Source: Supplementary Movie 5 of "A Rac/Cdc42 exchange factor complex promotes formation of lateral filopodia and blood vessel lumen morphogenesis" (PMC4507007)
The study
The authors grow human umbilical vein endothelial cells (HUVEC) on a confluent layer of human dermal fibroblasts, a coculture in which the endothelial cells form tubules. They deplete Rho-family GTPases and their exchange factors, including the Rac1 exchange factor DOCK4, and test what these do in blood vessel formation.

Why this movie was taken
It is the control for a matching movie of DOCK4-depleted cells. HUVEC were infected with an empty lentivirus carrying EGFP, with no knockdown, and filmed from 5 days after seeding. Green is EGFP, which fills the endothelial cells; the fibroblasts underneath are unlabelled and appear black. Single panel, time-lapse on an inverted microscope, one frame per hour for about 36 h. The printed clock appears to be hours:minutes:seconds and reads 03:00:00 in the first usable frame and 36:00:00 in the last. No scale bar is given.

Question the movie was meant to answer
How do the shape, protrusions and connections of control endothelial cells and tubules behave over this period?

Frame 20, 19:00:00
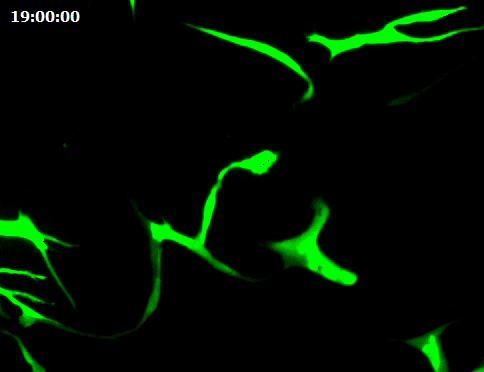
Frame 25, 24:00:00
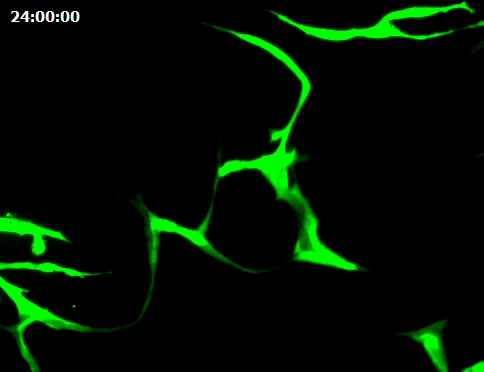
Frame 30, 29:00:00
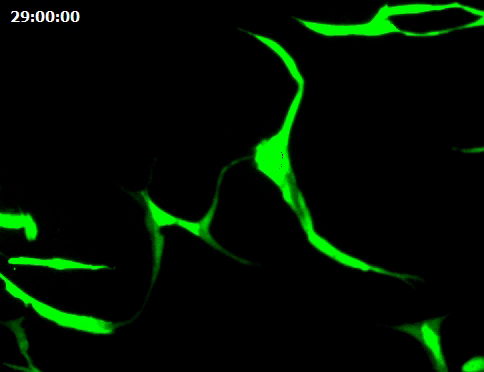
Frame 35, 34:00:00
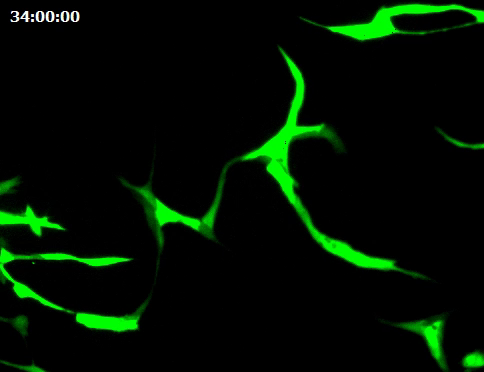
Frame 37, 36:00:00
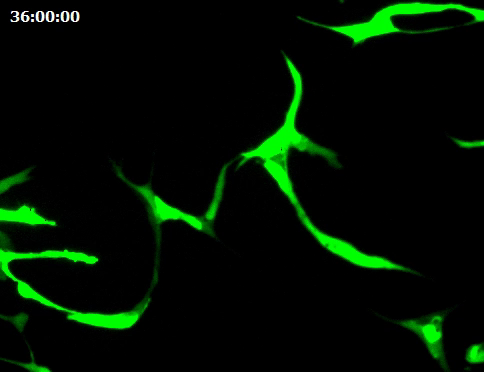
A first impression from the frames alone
The 'tether' overshoots the slender cell's rear as a straight hair-thin process, then appears to be replaced by a curved link to the hub, so it may be a separate dim cell. Seen: as the bright slender body moves hubward, the dim strand from the cord passes its rear corner and continues in a straight line into empty ground (23:00 to 25:00). By 26:00 this extension is gone and the strand curves smoothly into the hub. From 33:00 to 36:00 its cytoplasm shows distinct boundaries, including an edge at the cord. A trailing tail left by the slender cell should end at that cell. Inference: a dim cell or a cord-derived process may have used the slender cell as a guide, overshot it, then redirected to the hub, a relay in which one cell takes over another's link. The extension could instead be an old retraction fibre, a side filopodium of the slender cell, or an overlapping process. The notes explain the strand as a simple remnant and do not mention the overshoot.

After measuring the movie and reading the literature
Vessel bridge empties, overshoots, then refills
In one event, a bright vessel-lining cell slid off a thin bridge, a hair-thin process briefly shot past its rear and vanished, and the bridge then refilled over ten hours from the older cord's end, possibly by a dimmer neighbouring cell, though cell identity was not tested.

The tests that would identify the cells, a membrane, junction or nuclear label or a second colour, cannot be run on this single EGFP channel. The one available substitute went against the two-cell claim: the brightness edge between cord and bridge (drops of 50-108 grey levels over 4 pixels in frames 26-36, 139 in 37) is no steeper than ordinary thinning of other cells in the field (55-158).

What is seen is one event. A bright slender endothelial cell bridges the cord and a rod-shaped cell, then slides to the forming hub. Signal in the lower bridge falls more than tenfold between 21:00 and 23:00 as it leaves. A thin process then appears beyond its rear corner: absent at 22:00, a stub at 23:00, clear at 24:00 and 25:00, gone at 26:00. Its tip advanced 12-18 pixels in an hour, well beyond image drift, so it is not simply an old fibre uncovered. It continues the tether with a gentle bend of about 6-10 degrees, so it is not perfectly straight.

From 25:00 to 36:00 the bridge refills sevenfold, with a fixed brightness level travelling up it from the cord end, while a reference cell dims, excluding a gain rise. A dim T-shaped node sits between bridge and cord in frames 26-37. In five of those twelve frames brightness dips and rises again across the edge, and at 35:00-36:00 a gap isolates the bridge segment. A dimmer neighbour moving into the bridge is therefore my preferred reading, at about 60%. The overshoot could as well be a filopodium of the slender cell. Guidance by the slender cell is untested, and a similar upright hair at the left corner has no slender cell beside it.

Refilling is not a general rule here: of three strands that emptied, one refilled, one regained signal only at its lowest end, and one was lost. The full sequence is in 0 of 3 other hourly movies opened. Control Movie 7 has a partial match, with a strand that passes a bright cell and gains signal, but no cell leaves it and its overshoot becomes a branch.

The paper shows this field only to 20 h, before the event, and its stills of Movie 7 mark only protrusions. The nearest paper opened, PMC6119192, already shows endothelial cells moving over one another at new links. What remains new is a single, unproven sequence.

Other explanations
1. Trailing tail of the slender cell plus a side filopodium at its rear corner: about 45% for the overshoot, about 25% for the whole sequence. For: the tether appears exactly where the bright body leaves and lengthens with the receding rear; the frame-24 stub rises from the bright corner; filopodia are common. Against: does not by itself explain refilling from the cord end. A tail later covered by a neighbour fits everything.
2. Old retraction fibre merely uncovered: about 8%. For: thin, short-lived. Against: absent in frame 23 and its tip advances 12-18 px.
3. Protrusion along an unseen fibroblast or matrix track, compatible with either owner: about 30%. For: a similar upright hair (7-12 deg, median 15-23 grey levels) stands at the left cord corner in frames 30-37 with no slender cell near. Against: fibroblasts are unlabelled; no fixed landmark links earlier faint signal to the site.
4. Cord cytoplasm or cord cell extending into the tether (one cell): about 15%, raised after a check. For: edge no steeper than normal tapering. Against: late gap between cord and bridge segment.
5. Drift, focus or display artefact: under 3% (reference cell falls).

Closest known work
PMC6119192 (opened, passages), nearest: zebrafish endothelial cells use each other as substrate and move over one another at new anastomoses, turning unicellular links multicellular. Same: endothelial cells advancing along one another at a new link. Different: in vivo, junction reporters, minutes. Left as new: only the sequence of departure, short overshoot and refill of a single-strand bridge, n=1.

PMC6594931 (opened, passages): endothelial cells overtake and exchange places in aortic-ring sprouts over 36 h. Different: nuclear tracking, multicellular branches.

PMC4654812 (not opened): models of tip-cell overtaking.
PMC6557217 (not opened): filopodial contacts before capillary anastomosis, fixed tissue.
PMC10198726 (not opened): neural crest leaders leave matrix for followers; analogy only.
Searches gave no closer match.

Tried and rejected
Edge steepness as proof of two cells: rejected, overlaps ordinary thinning elsewhere. Right-arm loss as the source of bridge gain: amounts do not balance and both are monotonic. Earlier faint blob above the rod as a pre-laid track: 7-10 px away, no stable landmark. Exact straightness of tether plus overshoot: differ by about 6-10 deg. Brightness inside bright body or hub: saturated. Refill as a general fate of emptied strands: mixed; of three strands that emptied here, the bridge refilled, the left leg regained signal only at its lowest band (8 to 330, frames 28-37) while its middle stayed low (28 to 45), and the right arm was lost.

